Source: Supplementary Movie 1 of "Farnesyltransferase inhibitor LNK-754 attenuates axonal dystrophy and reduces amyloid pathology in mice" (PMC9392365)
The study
The authors test two farnesyltransferase inhibitors, LNK-754 and lonafarnib, in mouse models of Alzheimer's amyloid pathology, and use cultured neurons to examine what the drugs do to endolysosomal organelles.

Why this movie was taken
It is the vehicle control for the live-imaging experiment; companion movies show drug-treated neurons. Primary forebrain neurons from wild-type E15.5 mouse embryos were grown for 7 days, then given DMSO (vehicle) for 48 hours. They were moved to conditioned medium with 25 nM LysoTracker-Green, a dye that marks acidified late endosomes and lysosomes, and imaged live after 30 minutes. It is a single panel with inverted contrast: LysoTracker signal appears as black puncta on white. Neuron outlines are not separately labelled. The methods describe 1-s exposures every minute for no more than 30 minutes, on a widefield microscope, with a 60X confocal used for single-neuron kymographs; which applies to this file is not stated. There are 27 frames, with no printed clock or scale bar.

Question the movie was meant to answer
In vehicle-treated neurons, where are the LysoTracker-labelled vesicles, and do they move, in which direction, how far and how fast?

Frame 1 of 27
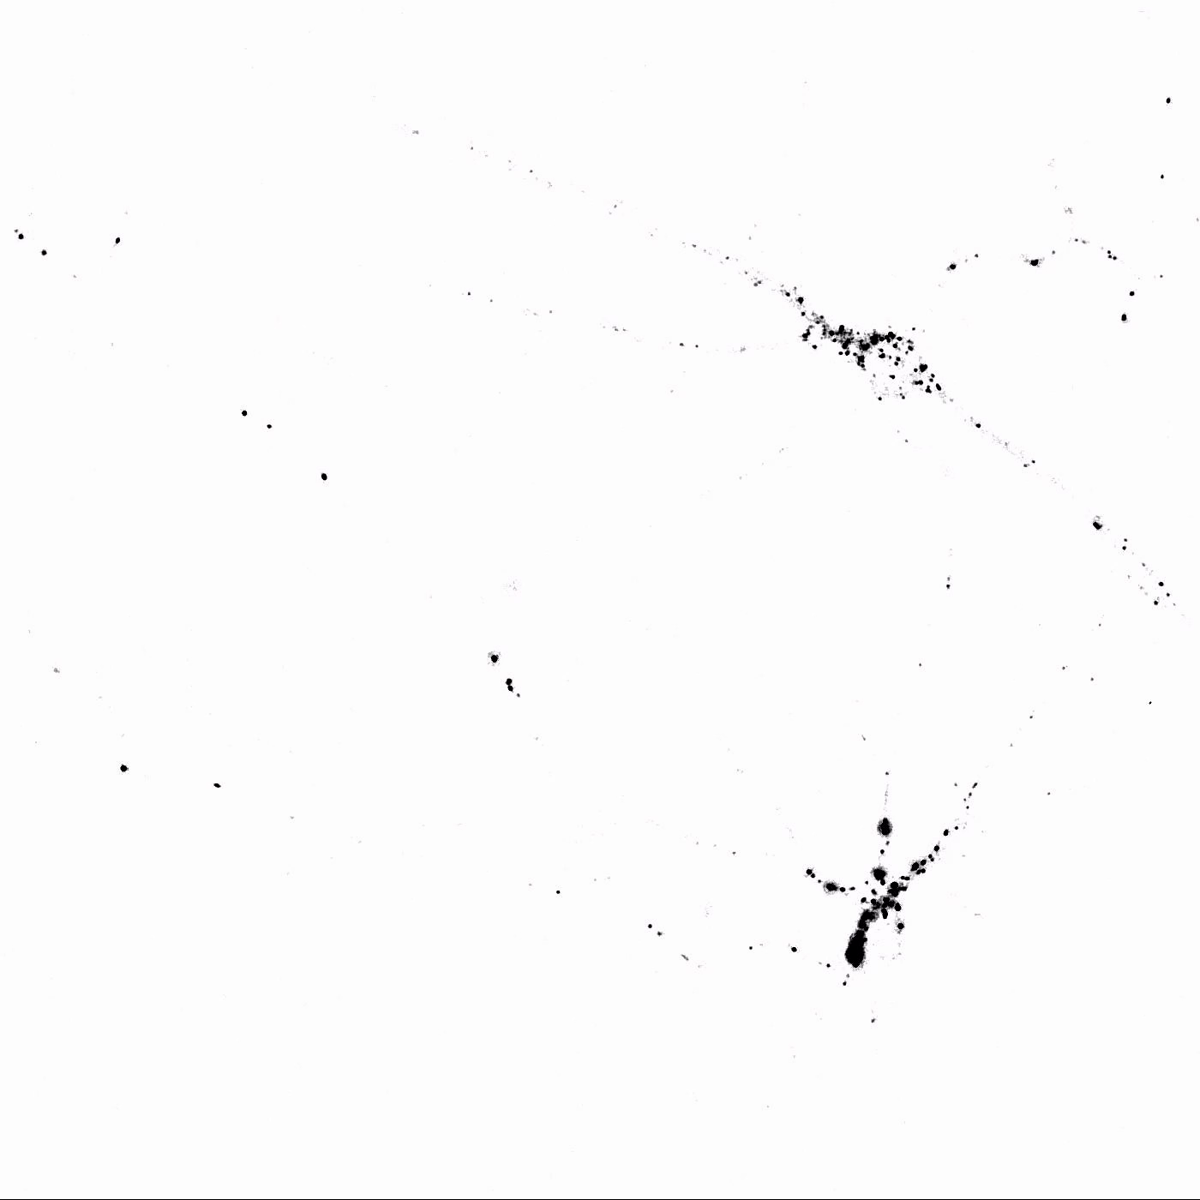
These primary forebrain neurons keep their degradative organelles both in the cell body and along neurites. LysoTracker, a weak base, is trapped in compartments acidified by the V-ATPase, so each punctum is an acidic late endosome, lysosome or probably sometimes an autolysosome. In other work, dynein carries such organelles toward the soma and kinesins carry them outward. Axonal microtubules point plus-end out, so direction there indicates the motor, while mixed polarity in dendrites makes it ambiguous. Maturing endosomes and autophagosomes generally acidify as they travel toward the soma, where mature lysosomes concentrate. This vehicle control sets the baseline for asking whether farnesyltransferase inhibitors alter that traffic.

At the start, acidic organelles are concentrated in two cells. The upper cell holds many separate small puncta in its body, with sparser ones strung along long processes. The lower cell has larger, crowded acidic bodies in its centre and short branches, some merged into dense masses; these could be tight clusters, enlarged lysosomes or saturated signal, and perhaps a stressed or non-neuronal cell. Isolated puncta elsewhere, some in rows, probably lie in unlabelled neurites, many of whose parent somata cannot be identified. A single frame cannot show which organelles are moving.

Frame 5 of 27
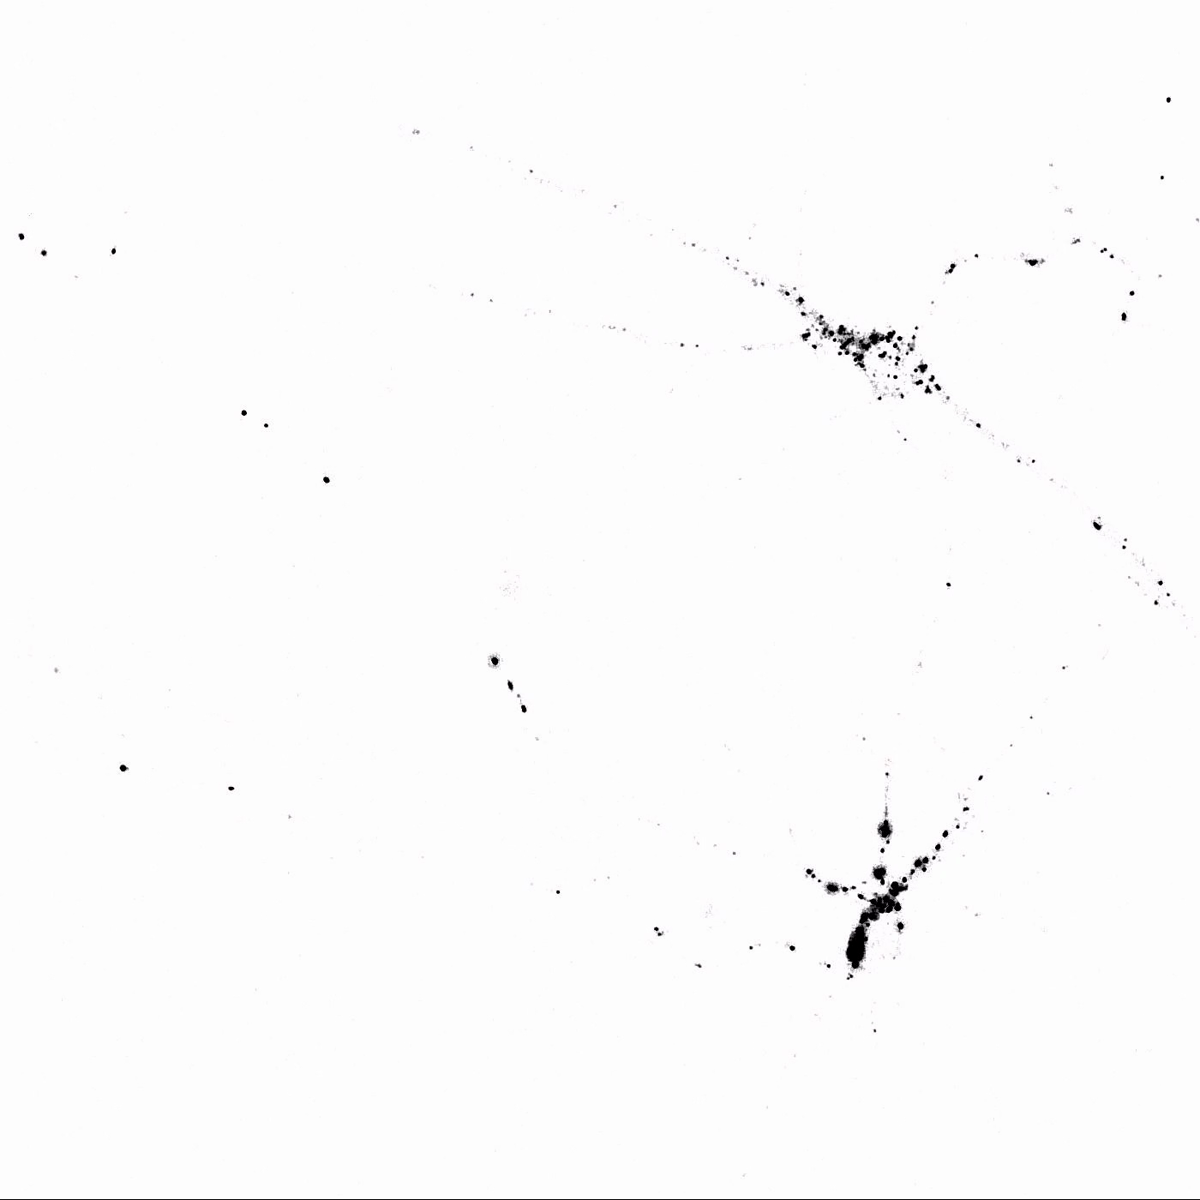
Acidic organelles in these neurons are mostly held in place while a minority travel short distances along neurites, in both directions. In the lower cell's longest branch, a distal punctum advances away from the soma, appears drawn out along the neurite midway, then pauses. On the upper cell's curved process, which can be followed to its soma, a small vesicle goes the opposite way, soma-ward, until it meets a large, parked acidic body. An elongated vesicle among the puncta beside the lower cell creeps toward that cell, but its neurite's origin is unknown. In the isolated row, one of two adjacent organelles separates from its partner in small steps, while the large one behind stays nearly still.

Sustained, track-aligned displacement favours motor transport over diffusion, although an outward run in a possible dendrite does not identify kinesin. Stationary neighbours argue against stage drift, and suggest tethering or balanced opposing motors. The largest net shifts are well under one upper-soma length; without timing or scale, speed is unknown. In the lower soma, puncta draw closer together, probably through local clustering, while the upper cell's soma pool largely persists. Faint puncta that vanish may simply leave focus.

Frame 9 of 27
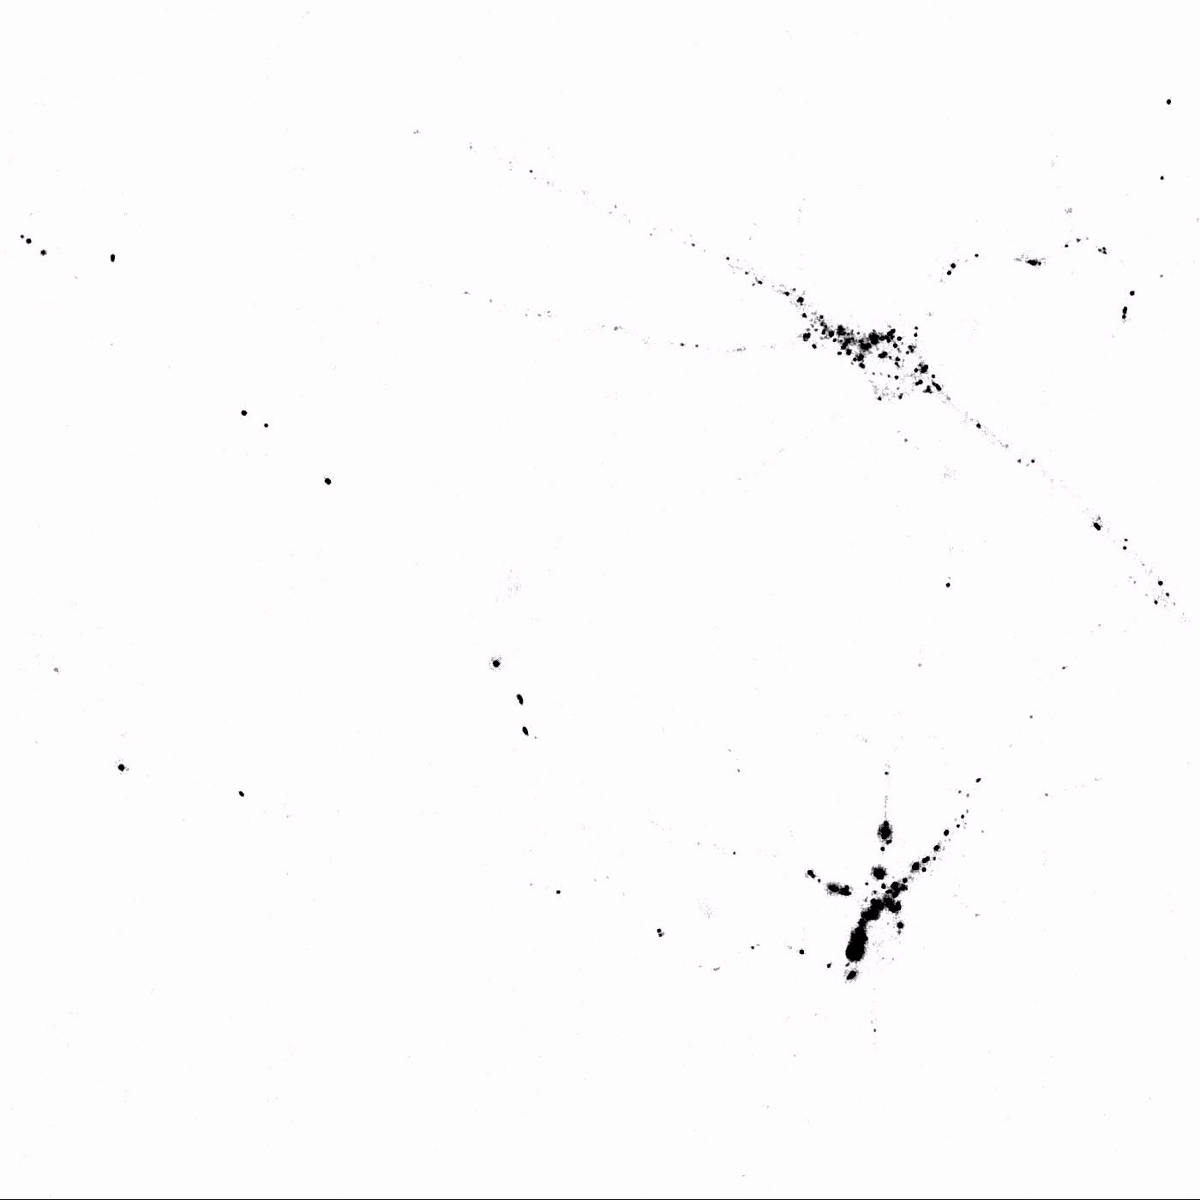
Acidic organelles in these neurons still move by short, directed shifts against a largely anchored background. In the isolated row, the two smaller organelles creep away from the large, nearly stationary one; each appears drawn out along the track at some point. The nearer one meets the small parked vesicle ahead of it, but overlap and fusion look alike here. The isolated organelle farther out and the one approaching the lower cell keep their headings in small steps, as expected of motor-driven cargo that repeatedly stalls.

The lower cell's long branch carries cargo both ways. Its distal organelle, which had run outward, has stopped and slips back slightly, while nearer the soma one of a touching pair peels off soma-ward. On the upper cell's curved process a small punctum appears on the soma side of the large acidic body by frame 9; it may have budded from it or passed through from behind.

In the lower cell, an acidic body separates from the dense mass toward the nearby cell edge, so at least part of that mass is probably a cluster of separate organelles. In its side branch, small vesicles gather against a larger body, perhaps docking. The upper cell's soma pool stays broadly in place, consistent with a relatively stable perinuclear reservoir.

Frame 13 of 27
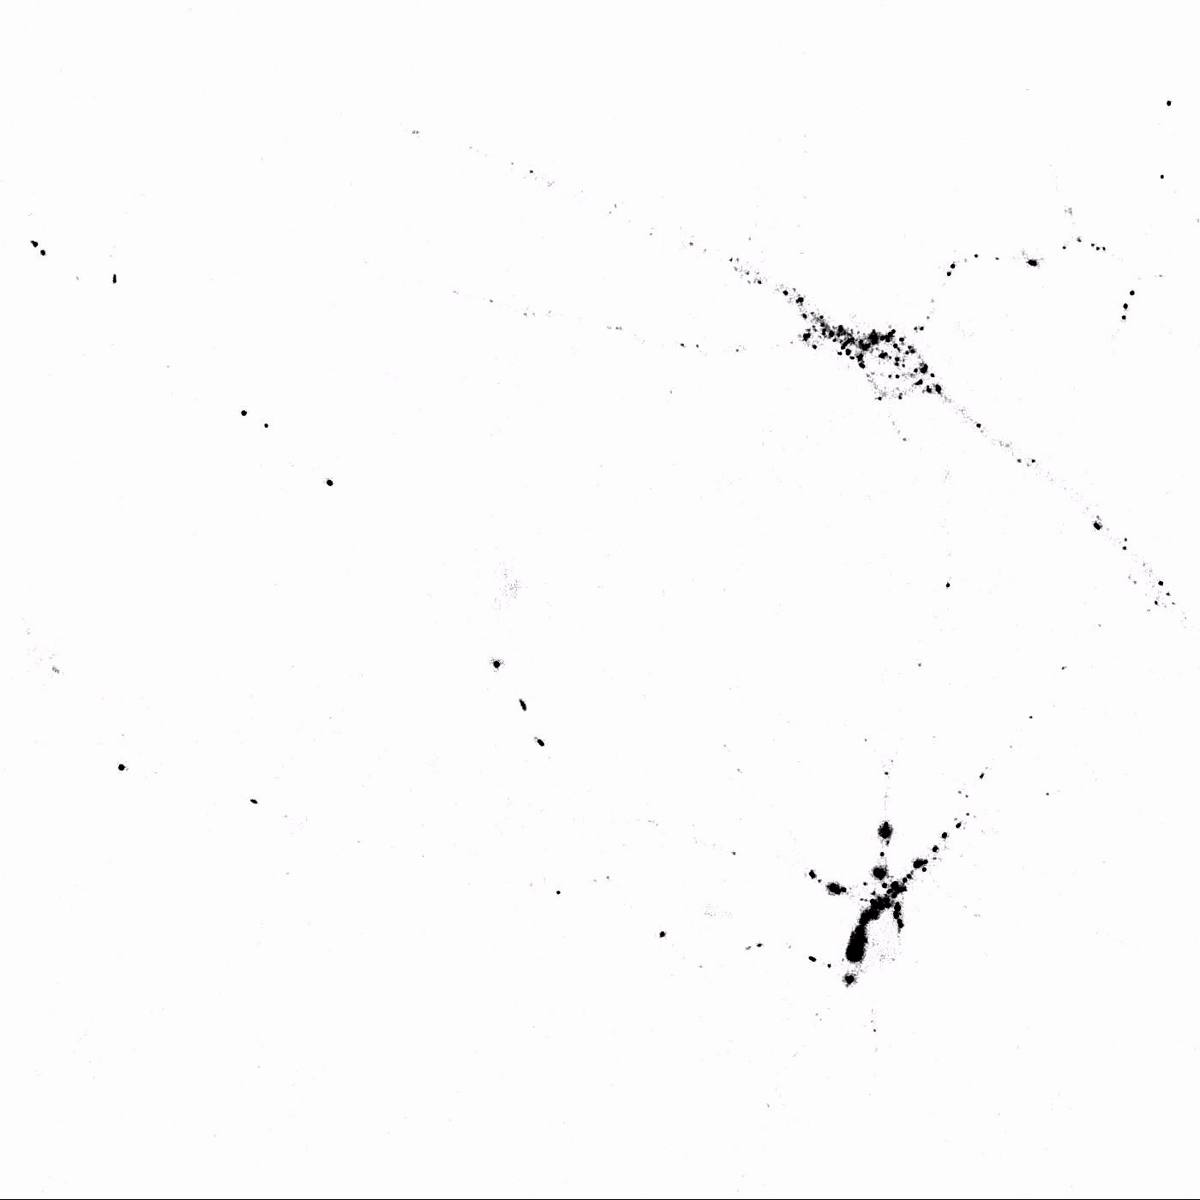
Acidic organelles in these neurites are increasingly running into one another, as independently driven cargo catches up with slower or parked cargo. In the isolated row, the leading vesicle travels nearly three times as far as the one behind it while the large organelle stays put, so each seems to be driven separately rather than carried by a moving neurite. On the track beside the lower cell, two vesicles continue toward the cell, and a faint, elongated one, the farthest traveller here, closes on the slower of them; farther back, a pair becomes a single punctum. In the far row, two small organelles come together and approach a stationary third. These contacts could precede the fusion by which late endosomes and lysosomes exchange contents, but could equally be queuing on one track.

On the upper cell's curved process, the small punctum that appeared beside the large body continues soma-ward, while in a thin process on the opposite side an organelle backs away from the soma. In other work axonal microtubules are almost all plus-end-out but dendritic ones are mixed (PMC10035078), so these may be different neurite types.

The body that left the lower cell's mass stays separate, while a string of puncta now links that mass to another body across the soma. The upper soma pool persists.

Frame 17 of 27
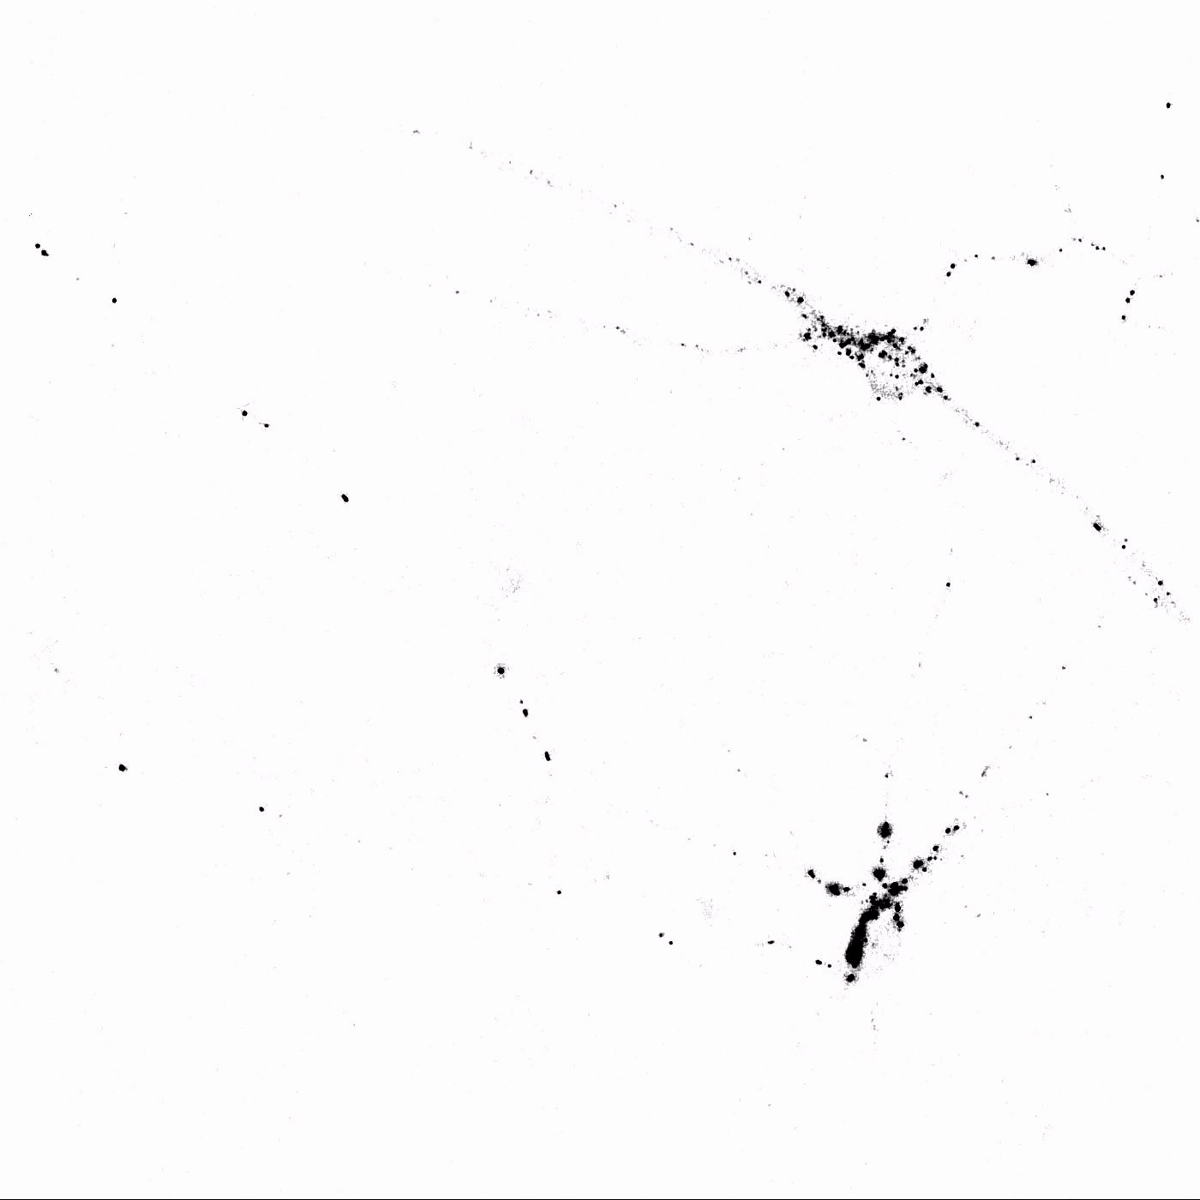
Two contacts described at frame 13 now look more like passing encounters than completed fusions, because the organelles come apart again. On the track beside the lower cell, one vesicle of the pair stays exactly where it was parked, while the other emerges on its far side and edges toward the cell. In the isolated row, the elongated middle organelle resolves into a small punctum that stays behind and a larger one that creeps on. A small punctum was already parked near there before the larger one arrived, so passing is likelier than lysosomal fission, though fission would look similar. New contacts form meanwhile: the faint vesicle beside the lower cell catches up with the slower one and overlaps it.

The row's leading vesicle still travels about twice as far as the one behind. The large organelle, previously parked, now shifts the same way, mostly early on, so its anchorage was probably reversible or its motors only intermittently engaged. Two lone organelles farther out go farthest, in small steps over successive frames, while nearby puncta remain fixed, again arguing against stage drift. Their somata are unidentified, so retrograde or anterograde cannot be assigned. Both somatic pools broadly persist.

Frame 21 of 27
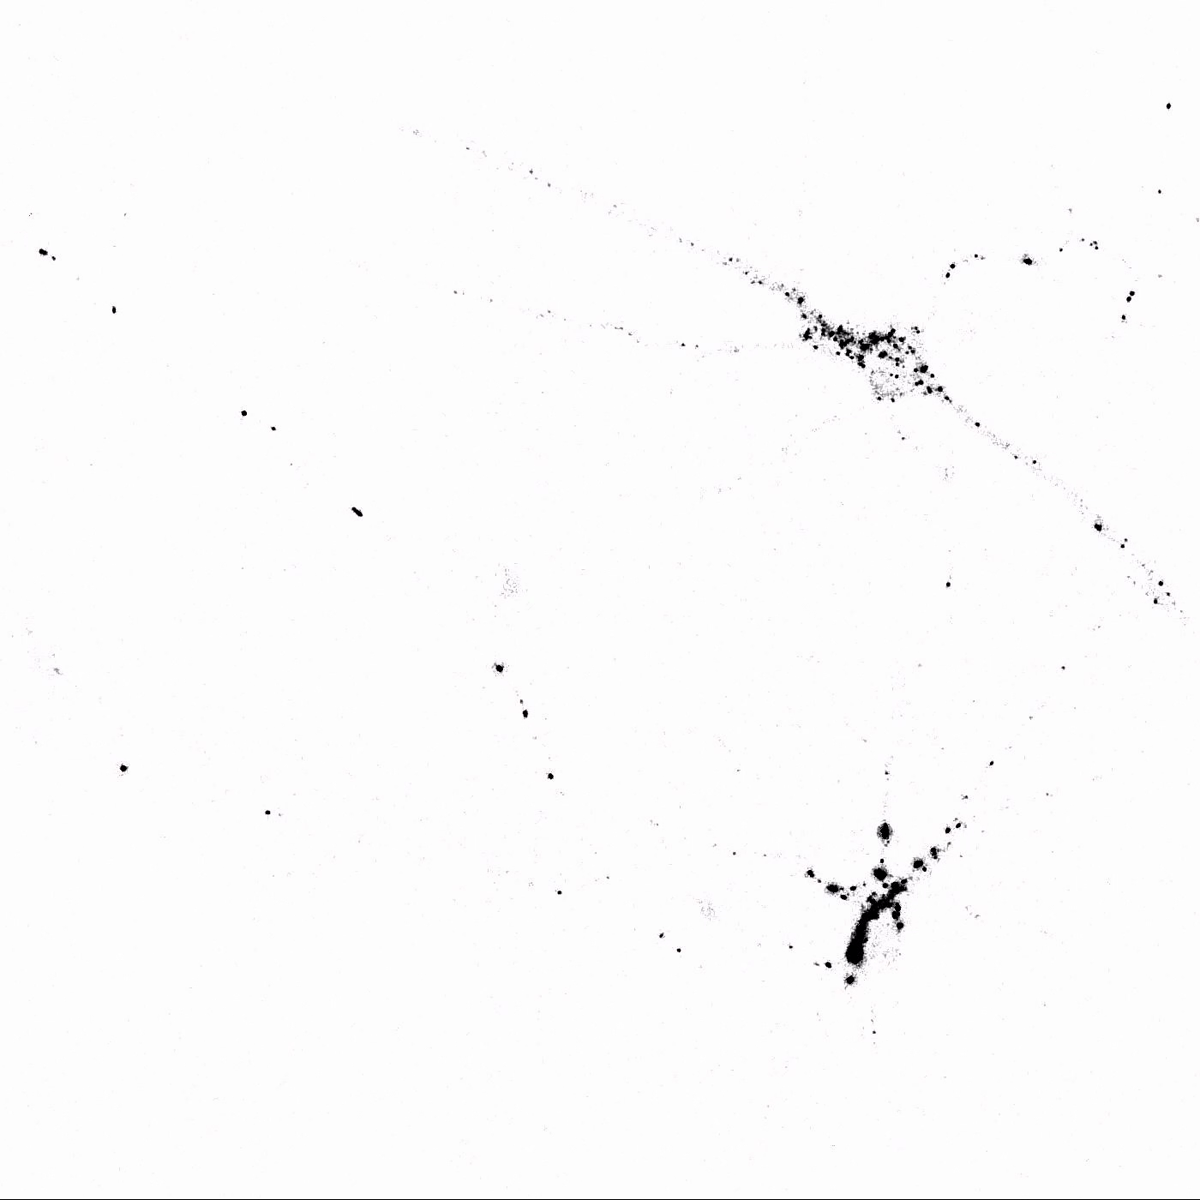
Acidic organelles still move as individuals, stopping and starting on their own. In the isolated row, the leading vesicle steps away steadily while the middle pair and the large organelle have stopped. That supports the large one's earlier shift being a brief release from anchorage.

A lone organelle farther out again goes among the farthest. It creeps, then takes its largest step last, when it also looks drawn out. Motor force may stretch it, but movement during the exposure, or two overlapping vesicles, would look similar. In the far row, a small vesicle emerges beyond the parked organelle, probably having passed it.

Beside the lower cell, the leading vesicle runs up against the punctum parked near the cell edge at frame 18 and stays joined to it to frame 21, a possible docking or fusion. Behind them, the overlapping pair draws out into a streak at frame 19 and resolves into two: one punctum follows slowly, while a faint one runs ahead to just behind the joined pair. This is best read as overtaking. Farther back, one of the earlier resolved pair moves cellward while its partner stays, so that contact did not commit them to fusion. The long branch's distal organelle resumes its outward run. Both somatic pools persist.

